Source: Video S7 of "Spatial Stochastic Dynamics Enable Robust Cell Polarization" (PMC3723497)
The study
The authors combine live imaging and computer modelling to study how budding yeast (Saccharomyces cerevisiae) responding to mating pheromone form the polarisome, a protein complex at the tip of the mating projection that helps organise actin cables and secretion. Spa2 is an abundant polarisome scaffold protein.

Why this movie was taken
It is a recording of the polarisome in living cells, for comparison with a simulation. Cells expressing Spa2-GFP (no mutation is mentioned for this movie) were treated with 20 nM alpha-factor for 2 h, a low dose used for imaging a single projection, then imaged under isotropic conditions (uniform pheromone, no gradient). Cells were immobilised on concanavalin A-coated glass and imaged by confocal microscopy with a 60x objective. There is one panel; the only label named is Spa2-GFP, and the signal appears red in the frames, presumably a display colour. Frames were taken every 10 s; 1 s of video is 30 s of real time. The file contains repeated frames. No clock or scale bar is visible in the frames supplied.

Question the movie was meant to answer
How do the position, shape and brightness of the Spa2 signal behave over time in a pheromone-treated cell?

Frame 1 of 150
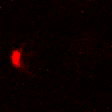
This yeast cell has already polarised: after two hours in alpha-factor it holds nearly all its detectable Spa2 in one compact cap, with no second site of comparable brightness. Faint signal spreads from one side of the cap, probably dilute cytoplasmic Spa2 in the projection and cell body behind it, which would put the cap at the projection tip. The cap is about twice as long as it is deep, as expected of a scaffold lying along the cortex. Its core looks saturated, so small differences in Spa2 density there would be hidden.

From other work, pheromone binds the receptor Ste2 and frees Gβγ, which recruits the Cdc42 activator Cdc24 through Far1. Active Cdc42 then helps localise Spa2 and the formin Bni1. Bni1 nucleates actin cables, and myosin V carries secretory vesicles along them to the tip, bringing membrane and more polarity proteins. Spa2 helps hold Bni1 there, so the loop can reinforce itself, while diffusion and endocytosis tend to disperse it.

Uniform pheromone gives this cell no outside direction to follow, so the movie tests whether its internal feedback holds the polarisome steady or lets it move, reshape and vary in strength. One frame cannot yet tell.

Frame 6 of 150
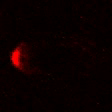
The polarisome holds its place at the cortex: the saturated core of Spa2 has not moved detectably and is still about as long as before. The cap now reads as a crescent, with its convex side outward and dim arms running back from both ends, so Spa2 appears to follow the curved membrane of the projection tip. This strengthens the case that the cap sits at the tip. It also amends my first note: some of the faint signal I called cytoplasmic is probably sparse Spa2 on the flanking cortex, while the haze directly behind the cap may be cytoplasmic or out-of-focus protein.

A dense centre with dim flanks would fit recruitment concentrated at the tip, with Spa2 escaping sideways or binding more weakly where active Cdc42 falls off. I would not yet call this spreading, because the blocky first frame may have hidden the arms through compression.

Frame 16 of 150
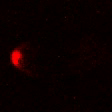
The polarisome keeps its site but shifts the balance of Spa2 within it. Over about 20 s, two real exposures at the stated rate, the cap's outer edge stays put, so the projection tip has not visibly advanced or turned. The core, however, becomes lopsided: its inner face first thins toward one flank, then the opposite half thickens toward the cytoplasm while the core shortens slightly. Change this fast suggests Spa2 is exchanging or moving locally within an anchored zone, perhaps as clusters or vesicle-rich areas shift beneath the membrane. A slight focus change across the curved tip could also thicken one half, and compression may sharpen the notch.

The dim arms persist while the haze between them fades, which supports sparse Spa2 on the flanking cortex. Their fainter signal need not mean Spa2 moved into the core, because saturation hides any gain there. The lopsidedness must last, or be followed by drift, before I would call it wandering.

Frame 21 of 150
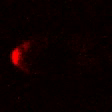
The polarisome keeps its main site, but the Spa2 around it rearranges within a single change of image, about 10 s at the stated rate. The inward bulge is gone, leaving a narrower, more even core on the same outer edge, so the lopsidedness was transient. At the same time a patch of Spa2 brightens on the flank the bulge had leaned toward, behind the core and joined to it by dimmer signal. The core leans the same way: its end there reaches slightly further, and its opposite end draws back by roughly a tenth of the core's length, too small a step to call wandering.

Some Spa2 may have left the core and been carried or diffused along the cortex, or the flank may have captured it from the cytoplasm, perhaps where active Cdc42 briefly rose. The frames cannot separate these, and a focus shift could contribute, although it would not easily brighten one flank while the cortex beside the core's other end dims. The patch remains far weaker than the core, so I would not call it a rival polarity site unless it persists or grows.

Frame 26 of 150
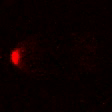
The polarisome has lost its side patch and again holds nearly all its bright Spa2 in one cap, so the flank patch was a short-lived excursion and not a rival polarity site. It vanishes in one change of image, about 10 s at the stated rate, leaving only a faint haze along that flank. The core also draws in at the end nearest the patch and becomes slightly deeper, while its outer edge barely moves.

Membrane proteins generally diffuse slowly in yeast, so sideways spreading alone would probably smear such a patch before erasing it. Release into the cytoplasm is a likelier route, perhaps because the flank had too little active Cdc42 to retain Spa2 against the stronger tip site. The core may have recaptured some, but saturation hides that. The opposite arm dims too, so a focus shift could explain part of the loss. So far the site is steady while its edges fluctuate.

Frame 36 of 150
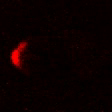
The polarisome extends along one flank of the projection, probably the flank that held the earlier patch, while its main site stays anchored. Over about 20 s, Spa2 first brightens beside the core as a short arm, then farther back as a distinct patch, joined to the core by a slightly dimmer neck. The core's outer edge barely moves, and its opposite end reaches a little along the other flank.

The order suggests outward spread, but simple diffusion from the core should leave signal that falls steadily with distance. A patch beyond a dimmer neck fits better with Spa2 being captured locally, or moving as a cluster. Active Cdc42 or actin-guided delivery may be favouring that flank. The much fainter opposite arm argues against a simple focus change, though a tilt could contribute.

If this is the same flank, I dismissed the earlier patch too readily: that cortex may remain receptive after Spa2 leaves. Whether the patch pulls the polarisome sideways depends on whether it now outlasts one image.

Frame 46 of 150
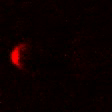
The polarisome again gives up its side extension, but more gradually than before, and its core ends about where it began. The patch outlasts one image: about 10 s later, at the stated rate, it is narrower and the dim neck has filled in, making it a continuous arm from the core. In the next exposure the arm loses roughly half its Spa2, most clearly in its outer part, leaving a dimmer, shorter tail. The core's near end creeps slightly toward the arm at first, then settles back.

The filled neck weakens my case for a separate cluster, since signal now falls away steadily from the core. Yet the core gains no visible length as the arm fades. Recapture of the arm's Spa2 is possible, because saturation could hide it, but release into the cytoplasm is at least as likely: faint haze appears behind the arm as it thins.

The core's opposite end and outer edge hardly move either, so this flank held extra Spa2 for about 20 s without drawing the main site with it. A focus shift might contribute, but the opposite arm holds or gains a little as this one fades. Lasting sideways movement would require both core ends to shift the same way.

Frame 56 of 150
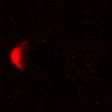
The polarisome shifts its sparse Spa2 from one flank of the projection to the other, then thickens at its centre. About 10 s on, at the stated rate, the arm that began brighter gains Spa2 and reaches farther back. In the next exposure that arm fades to a faint patch beyond a dim neck, while the opposite end of the core brightens and lengthens along its own flank. The core deepens toward the cytoplasm, and its outer edge barely moves.

Because both flanks gain Spa2 in turn, my idea of a single specially receptive flank is weaker. Active Cdc42 and vesicle delivery probably fluctuate around a stable tip site, so either edge can briefly hold more scaffold. The deeper core may mean Spa2 was recaptured or newly recruited, or that vesicle-rich material built up beneath the membrane. A rocking or refocusing tip could mimic part of this. Without retreat of one core end, it is still not lasting sideways movement.

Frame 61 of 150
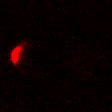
The polarisome slides sideways toward the flank that held the faint patch, in a single change of image, about 10 s at the stated rate. The saturated core lengthens along that flank, and its opposite end draws back by a similar amount, roughly a sixth of the core's length. The bright extension on the opposite flank shrinks to a trace. The patch itself does not strengthen; it stays dim beyond the core's advanced end.

This is the movement I was looking for: both core ends shift the same way. The outline of the cap changes much less than the core does, so Spa2 has moved along a nearly stationary cortex, which argues against a simple shift of the whole cell. Spa2 probably dissociates at one edge and binds at the other, as active Cdc42 or vesicle delivery favours that side. Competition between the edges for a limited supply of either would do this quickly, without bound Spa2 having to diffuse the whole distance. A slight turn of the tip could contribute. One step is not yet wandering: the core must stay there, or move on, to show that the site has been relocated.

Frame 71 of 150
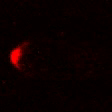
The polarisome reverses its tilt, so the sideways step seen last time was not the start of steady wandering. At the stated rate, the first 10 s leave the core still displaced the same way, with a slightly longer, tapered end and faint Spa2 strengthening beside the opposite end. In the next exposure the leaning end draws back, while the opposite flank regains a short, moderately bright tail continuous with the core. The outer edge hardly moves. The displacement has therefore lasted only 10–20 s, and the core is now about a third of the way back.

Again one core end retreats as the other side extends, now in the opposite direction, which fits competition for Spa2 or active Cdc42. It is not a simple slide, because the flank losing core also gains a dim arm reaching farther back. Some Spa2 may have been shed there, or captured separately; a small turn or refocusing could contribute. Repeated reversals suggest something limits each side's advantage, perhaps endocytosis or Cdc42 dilution by arriving vesicle membrane, but neither is visible here.

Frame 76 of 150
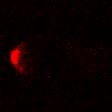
The polarisome thins its core while holding its site, and sends more of its visible flank Spa2 to the side that had just regained a tail. Within one change of image, about 10 s at the stated rate, the core loses its thick, inward-leaning half and becomes a narrower, more even band, with the leaning end drawn back further. The long dim arm on that flank fades and shortens. On the opposite flank, the tail becomes a weak patch farther back, joined to the core by slightly dimmer signal.

The core's other end does not grow toward the patch, so the reversal continues by loss on one side of the core and a gain only in sparse Spa2 on the other. The losses look larger than the patch's gain, and haze increases behind the core, so some Spa2 probably entered the cytoplasm instead of shifting directly between flanks. That makes simple competition between core ends less complete as an explanation. A focus change could thin the core and add haze, but would less easily brighten one flank while dimming the other.

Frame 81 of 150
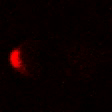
The polarisome slides toward the flank that held the weak patch. In one change of image, about 10 s at the stated rate, the saturated core gains nearly a fifth of its length at that end and thickens there, while its opposite end draws back by about half as much, so the core is only modestly longer but clearly displaced. The patch is gone, leaving a dimmer arm that tapers back from the core. The arm on the other flank nearly vanishes, and the haze farther behind the core clears.

This completes the reversal: after leaning to the first flank, the core has now crossed to the other side of its starting position, a swing of about a third of its own length in some 30 s. Gain at one end as Spa2 dims on the other flank fits a strongly binding, active-Cdc42-rich zone that has itself moved, capturing scaffold on one side and releasing it on the other. The patch may have marked cortex already becoming receptive. The outline on the patch side also bulges outward slightly, so a small shift or turn of the tip may account for part of the step, but not for most of it. The site has taken a second sideways step, opposite to the first; whether it holds decides if this is wandering or oscillation about the tip.

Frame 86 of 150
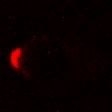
The polarisome redistributes Spa2 away from the end it had just built up and toward the other flank, so the sideways step I described last time did not hold. In one change of image, about 10 s at the stated rate, the recently enlarged half of the core thins from its inner face, while the opposite end lengthens by about a sixth of the core's length and curves back along its own flank. The core becomes a bent band, and the arm beside its thinned half narrows to a dim line that still runs well back, which fits sparse Spa2 on the cortex.

The thinned half draws back little if at all at its end, so there the tip has lost depth more than territory. Some Spa2 probably left for the cytoplasm, and active Cdc42 or vesicle delivery may now favour the other edge. Sharper focus could slim the band and arm, but would less easily lengthen just one end. The core's middle is back near where it sat before the last two swings, so the site looks as if it oscillates about the tip instead of drifting away.

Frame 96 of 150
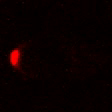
The polarisome contracts from both ends into a shorter, compact core, so its Spa2 now fluctuates in extent as well as swinging between flanks. In the first 10 s, at the stated rate, the notch on the core's inner face fills. The recently thinned end tapers inward and the adjoining arm fades, while the opposite end gives way to a dimmer tail with a faint patch farther back. In the next exposure that tail and patch weaken too, leaving a blunt oval about a fifth shorter than the earlier bent band, with only sparse Spa2 beyond either end.

Thickening at the centre as the edges thin suggests inward recapture, probably because feedback around active Cdc42 briefly favours the tip's middle; release into the cytoplasm could also contribute. Because both ends lose Spa2, competition between them cannot explain this step alone. A focal shift through the curved cap could also shorten it from both ends, so I hold this loosely. The outer edge still hardly moves: the site narrows without wandering.

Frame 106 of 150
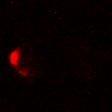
The polarisome keeps its compact tip core but regains Spa2 on one flank, and this Spa2 gathers into a patch. In the first 10 s, at the stated rate, a thin, uneven arm appears well back along that flank as the core narrows toward it. In the next exposure the arm's outer stretch dims and a brighter patch forms partway along, joined to the core by a dim neck. The core shortens further, more at the end away from the patch, where a dimmer tail remains.

Spa2 that first spreads thinly and then concentrates fits local capture or clustering, probably where active Cdc42 briefly rises. That revives the separate-cluster idea, though two exposures cannot show whether the same molecules gathered. The core's loss may have supplied some of it, so the inward recapture I proposed last time is at best part of the story.

Gain on one flank alone argues against focus as the whole cause. The far end has retreated, but the core has not advanced toward the patch, so it is still not wandering.

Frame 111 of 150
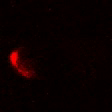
The polarisome commits more Spa2 to the flank where the patch formed, so this patch strengthens instead of vanishing. In one change of image, about 10 s at the stated rate, it becomes a longer, brighter arm that reaches farther back, and the dim neck fills in to join it to the core. Meanwhile the core thins from its inner face at the end nearest the arm, and the tail on the opposite flank fades to a trace.

The core may be feeding the arm along the cortex, but the arm stays brighter well back than near the core, so simple outward diffusion fits poorly. Local capture is more likely, probably because active Cdc42 or vesicle delivery has broadened along that flank. The added haze behind the arm could be cytoplasmic Spa2 or cortex out of focus, and a tilt of the tip could contribute.

This is one of the strongest one-sided extensions so far, yet the core's outer edge and saturated ends barely move. It would count as wandering only if the core followed.

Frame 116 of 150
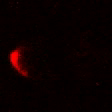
The polarisome draws its long side arm back toward the tip while its core regrows. In one change of image, about 10 s at the stated rate, the arm's outer stretch and the haze behind it disappear. A compact patch of Spa2 remains nearer the core, joined by a slightly dimmer neck. The core thickens on its inner face and tapers farther along the same flank, regaining the depth it had just lost. Its opposite end also lengthens a little, and faint Spa2 returns beyond it.

Flank Spa2 followed by core growth on that side also occurred in two earlier episodes, but other patches faded with no core growth, so a patch is at best an uncertain sign that active Cdc42 is about to strengthen there. Recapture of arm Spa2 probably feeds the core, directly or through the cytoplasm, which would let both ends gain. The patch could be a remnant and not a cluster moving inward. Sharper focus could clear the haze and sharpen the core, but would less easily produce the longer taper on one side.

The core has recovered at both ends, more strongly in the half facing the arm, and its outer edge stays put. The site has broadened, not wandered.

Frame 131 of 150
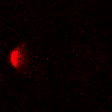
The polarisome lets go of its flank extension and returns to a compact cap at the tip, over about 30 s at the stated rate. First the patch of Spa2 loses its distinct form, blending into a smoother, dimmer arm, while a short arm brightens on the opposite flank. Next both arms become diffuse, the first spreading inward from the cortex, and the core's tapered end retreats. Finally most of that flank signal disappears, and the core deepens and regrows part of the way toward it, leaving a faint opposite arm and haze directly behind the core.

Blurring before loss favours Spa2 release into the cytoplasm, probably followed by some recapture at the active-Cdc42-rich tip, over a cluster travelling intact along the cortex. Tilted or defocused flanks could also look diffuse, although the core's outer edge stays sharp and fixed.

The broadening I described last time was temporary, so flank patches are weak predictors of lasting core growth. The tip site again outlasts its extensions without wandering.

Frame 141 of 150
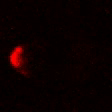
The polarisome extends its core around the flank that kept the faint arm, while Spa2 returns to the flank it had just left. In the first 10 s, at the stated rate, the core tapers toward that faint arm, and diffuse Spa2 signal appears off the opposite flank. In the next exposure the taper becomes a bright lobe curving back along the cortex, making the core roughly a quarter longer, while the diffuse signal gives way to a narrow arm with a weak patch.

The other half of the core dims along its inner face, so Spa2 released there may have supplied both flanks, probably through the cytoplasm. Gain on both sides again argues against simple competition between ends. Haze giving way to a thin arm fits cortical capture, though sharper focus could do the same; focus would less easily build a lobe at one end only.

Faint flank Spa2 again precedes core growth, so it may predict brief growth even if not lasting growth. The core's outer edge and far end stay put: the site bends and broadens without wandering.

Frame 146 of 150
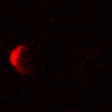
The polarisome loses core depth and spreads its Spa2 into a thinner crescent, so the lobe described last time proves brief. In one change of image, about 10 s at the stated rate, the core thins from its inner face, mostly in the half away from the lobe. The lobe narrows to a dimmer taper that reaches farther along its flank. On the opposite flank, the weak patch becomes a broader, smoother arm that meets the core.

Total signal around the tip falls by only a few per cent, so most of the Spa2 leaving the core probably stays on or near the flanking cortex, although saturation prevents a proper tally. Fluctuating active Cdc42 or vesicle delivery could loosen binding at the tip while sparse scaffold lingers on both flanks. A focus shift could also thin the core and blur the arm.

Over this recording, Spa2 swings, broadens and thins within seconds, and the core itself has stepped sideways and returned, yet no displacement along the cortex has lasted. The outer edge is steady now, but it lies about a tenth of the first cap's length beyond where it started; most of that shift came between roughly 80 and 160 s. The site is thus held near the tip despite uniform pheromone, and is not strictly fixed.

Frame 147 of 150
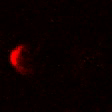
The polarisome shows no new behaviour here: the thin Spa2 crescent, its tapered end and the dim arm on the opposite flank all match the previous frame. This is the same exposure repeated in the file, so it is not evidence that Spa2 has paused or that the thin crescent is stable. Molecules may well be exchanging at the tip, but no time has been sampled in which to see it.

My last conclusion, that the site is held near the tip under uniform pheromone, needs a limit. At the stated rate the whole recording covers only about five minutes. That is long enough to show Spa2 rearranging within tens of seconds, but too short to rule out slower wandering of the site or, without a cell outline, to tell whether the slight outward shift is projection growth.

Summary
In pheromone-treated yeast, active Cdc42 is known to help recruit Spa2 and the formin Bni1. Actin cables from Bni1 bring vesicles to the tip, and Spa2 helps recruit Bni1, so the site can reinforce itself (PMC8824340) while diffusion and endocytosis disperse it. This cell began with one compact Spa2 cap, probably at its projection tip, and kept it for about 5 min. Spa2 around the cap rearranged between 10 s exposures. A patch appeared on one flank at about 40 s and a stronger extension there at about 70 s. At 120 s the core itself slid toward that flank by about a sixth of its length; it held there for 10–20 s, then swung back, and by 160 s lay slightly to the other side. A weak patch formed on the second flank at 150 s, and a long arm by 220 s, which was mostly gone by 260 s. The movie ends, at about 290 s, with a thin crescent reaching both flanks. The outer edge also moved outward by roughly a tenth of the first cap's length, mostly between 80 and 160 s, and then held.

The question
The movie answers this partly. Position: one dominant site persists. Its core takes brief sideways steps in both directions (compare frames 56, 61, 76 and 81) that leave little lasting displacement along the cortex, and it shifts slightly outward (frames 1 and 147). Shape: Spa2 changes within 10–20 s between a compact cap (frame 1), one-sided extensions (frames 36 and 111) and a crescent (frame 147), with either flank favoured in turn. Brightness: flank Spa2 clearly rises and falls, while the core stays brightest. Total signal at the tip varies by some 10–20% and shows no steady fall, so bleaching is not driving the changes; saturation hides differences in core density. One cell followed for five minutes cannot exclude slower wandering, and focus or tilt may contribute to some shape changes.

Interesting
1. The cap ends slightly farther out, and farther toward the second flank. The tip may be growing with its polarisome. However, the faint signal of the cell body behind appears to shift in the same direction, so drift or rocking of the whole cell is at least as likely. Confidence is moderate for the shift, low for growth. Image a cell-wall or membrane marker and fixed beads alongside Spa2.

2. Flank Spa2 sometimes peaks away from the core, beyond a dimmer neck (frames 21, 36, 106 and 111). This could mean local capture from the cytoplasm, since simple diffusion from the core should fall off steadily. Fast exchange makes this plausible: in the companion bleaching movie of another Spa2-GFP cell, the bleached tip regains about half its signal within roughly 10 s. Confidence is moderate. Image Spa2 with an active-Cdc42 reporter in fast z-stacks, photoactivate core Spa2 to see whether it supplies the patches, and repeat with latrunculin to test the need for actin.

3. The two flanks tend to be bright in alternation (correlation about −0.5 over 30 exposures), and each lean reverses. Competition for a limited supply of Spa2 or active Cdc42 could do this, with delayed inhibition ending each advantage; so could random fluctuation. Flank signal does not reliably forecast core growth: it preceded growth before frames 61, 81 and 141, but the patches at 21 and 36 faded without it. Confidence is low. Cross-correlate unsaturated flank and core signals across many cells, with and without endocytosis mutants.

4. The core's steps are small beside those in the companion movie of a cell lacking Spa2, where the polarisome marker Sec3 spreads along a long arc and its brightest point jumps well down one flank and back. Elsewhere, loss of Spa2 function likewise makes the polarisome broader and more mobile (PMC8824340). Spa2 may therefore help confine the swings seen here. Confidence is moderate, since the two movies use different markers and one cell each. Image the same marker, such as Sec3 or Pea2, in both strains.

